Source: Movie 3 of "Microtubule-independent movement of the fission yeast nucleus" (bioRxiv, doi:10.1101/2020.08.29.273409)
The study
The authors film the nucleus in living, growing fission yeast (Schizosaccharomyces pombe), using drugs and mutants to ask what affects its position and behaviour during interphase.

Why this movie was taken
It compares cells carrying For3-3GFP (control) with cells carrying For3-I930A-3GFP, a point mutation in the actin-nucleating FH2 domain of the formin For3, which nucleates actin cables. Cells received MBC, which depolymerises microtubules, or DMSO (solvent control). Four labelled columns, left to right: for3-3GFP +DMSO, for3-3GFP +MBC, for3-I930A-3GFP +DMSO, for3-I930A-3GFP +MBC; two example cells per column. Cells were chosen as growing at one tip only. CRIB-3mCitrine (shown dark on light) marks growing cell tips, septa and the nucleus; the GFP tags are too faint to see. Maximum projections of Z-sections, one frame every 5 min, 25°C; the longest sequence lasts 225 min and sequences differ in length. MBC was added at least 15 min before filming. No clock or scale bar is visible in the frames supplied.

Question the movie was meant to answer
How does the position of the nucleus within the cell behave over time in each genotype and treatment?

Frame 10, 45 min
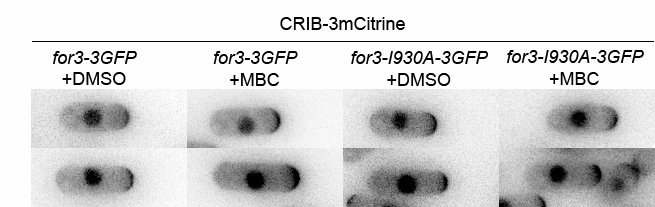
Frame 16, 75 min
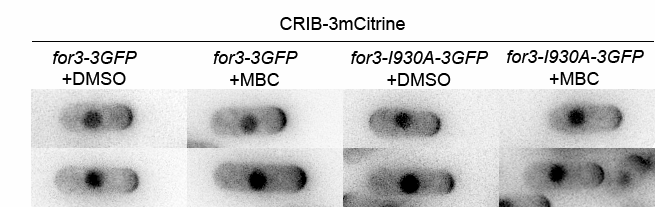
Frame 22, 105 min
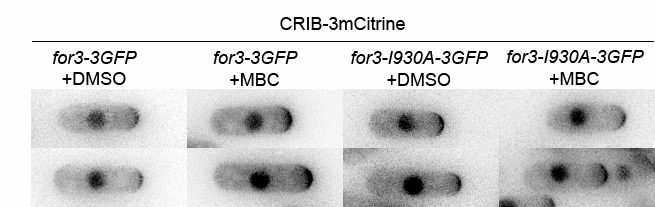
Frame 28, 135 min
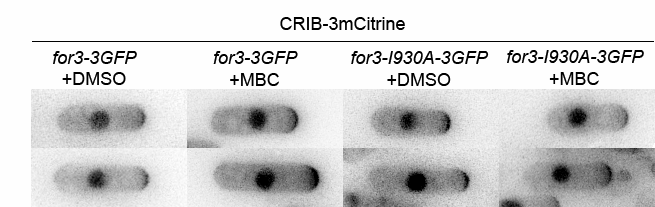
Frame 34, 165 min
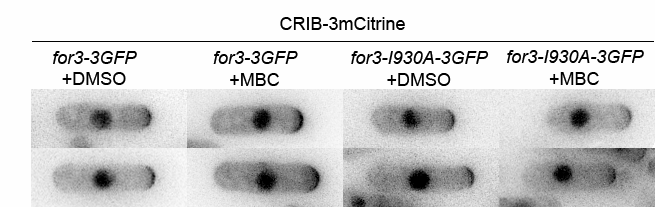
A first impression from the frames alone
Without microtubules, the nucleus follows the growing tip rather than finding the cell's middle, and overshoots. Seen: measured from the non-growing end, the upper nucleus advances by clearly more than half of the added length, passes the midpoint by about 105 min, and keeps advancing until it sits ahead at 170 min. The lower nucleus advances by about half and ends central. Both I930A MBC nuclei hold or gain a rearward offset. Inference: For3 activity seems to couple the nucleus to the growing end instead of measuring two ends as microtubule pushing does, so a centred nucleus in MBC could be a coincidence of one-tip growth. A centring device should have slowed or reversed the upper nucleus once it was ahead. Limit: one overshooting cell.

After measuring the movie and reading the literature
Without microtubules, one nucleus drifts past the middle
In fission yeast without microtubules, one of four tracked nuclei (in cells with working For3 and myosins, not centrifuged) moved steadily past the cell's middle towards the growing end; the paper already reports this actin-cable-dependent movement and that it is largely not centring.

The fission yeast nucleus normally sits mid-cell because microtubules push against both ends. The first reader saw a nucleus without microtubules pass the middle and keep going towards the growing tip, and inferred a For3-dependent link to that tip with no centring.

The limits come first. Overshoot is seen in 1 of 4 uncentrifuged MBC cells with normal For3 and myosin; the other three stay near or slightly behind the middle. Two of four myo52-deletion MBC nuclei that began ahead went back; the paper presents these as aberrant. Cells growing at both tips could not be tested.

The observation itself holds. The upper nucleus took 0.72 of the added length and went from 0.5 px behind the midpoint to 5.5 px ahead in 170 min, with frame noise near 0.9 px. It did not slow once ahead. About half of the final offset is one step at 150-155 min, but the trend is positive without it. The lower cell's ratio was 0.51, and its panel is frozen after 140 min. Both I930A nuclei ended 10-12 px behind.

The other movies test the inference. A nucleus spun towards the growing tip moved further off-centre, +14.0 to +22.6 px; one spun the other way hardly moved. Of eight For3-intact MBC nuclei seen ahead of the midpoint, five moved further ahead, one stayed level and two reversed. All four MBC nuclei lacking For3 nucleation fell behind. So the nuclei do not consistently slow or return once ahead, the result that would have refuted the reader, but 'follows the tip' is too strong: the nucleus is biased towards the tip, usually below tip speed.

The best explanation is the one offered, in a distance-dependent form: cables nucleated at the tip bias the nucleus towards it. The need for For3 nucleation is shown by the mutants; cables were not imaged here and the force mechanism is untested.

None of this is new. The paper states that the movement is 'largely independent of a centering mechanism', plots speed against starting position (Fig. 1I), shows these cells as kymographs (Fig. 2D), performs the proposed centrifugation test (Fig. 3), and plots late MBC nuclei biased to the growing tip (Fig. 5D). The published version repeats it. A related actin-driven displacement occurs in arrested mitosis without For3.

One loose end: 1 of 2 myosin V-deletion nuclei may close on the tip late, against the statement that movement never exceeds tip growth. I give it little weight.

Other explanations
1. A weak centring force from residual microtubules: about 4%. For: three cells stay near centre, two myo52 cells return. Against: the Movie 4 forward cell moves away from centre; tubulin imaging shows loss by 15-30 min; the paper finds no dependence on starting position in MBC, n=20.

2. Measurement artefact (swelling of the non-growing end, drift, tilt) as the source of the upper cell's overshoot: about 5%. Swelling is acknowledged in Methods. It would need about 12 px backward movement of that end; in the registered frames the end moves about 2.7 px forward. A fixed-reference check against the neighbouring cell failed: its edge wanders 209-217 px, so the paper's registration is trusted.

3. Passive carriage by growth without For3: about 1%. 4 of 4 cells without For3 nucleation elongate and fall behind.

4. A late step makes the overshoot: true of about half its size, not of its direction.

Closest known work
PMC8015250 (opened): the published version of the same paper. Same claim and centrifugation test. What is left as new: nothing of substance, only per-frame numbers for one cell.

PMC7814194 (opened): actin-dependent nuclear displacement in mitotically arrested fission yeast. Same: actin moves the nucleus off-centre. Different: mitotic, uses Cdc12, Myo2 and Myo51, does not need For3.

PMC2605553 (abstract only): model of For3 cable assembly; no nucleus in the abstract.

PMC6829894 (abstract only): review of nuclear mechanics in fission yeast.

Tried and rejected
A first threshold-based end tracker failed in lower I930A MBC and misplaced ends near neighbours; replaced by gradient-based ends. Both give about the same final offset for the upper cell (+5.0 and +5.5).
Late catch-up as a general rule: suggested by the lower for3-3GFP MBC cell, but its second-half gap still widens, +5.16 px/h.
Movie 4 rearward cell: last third shows an end-tracking glitch (apparent 9.4 px/h), so only the overall ratio is used.
for3-deletion MBC nuclei are not perfectly still: ratios 0.32 and 0.20, one at 5.1 px/h in its last third; the paper attributes such small values to end swelling.
Fixed-reference check using the neighbouring cell failed.
Movie 7 not opened (five-movie limit); Fig. 5 viewed instead. Two example cells per condition give no population rate.

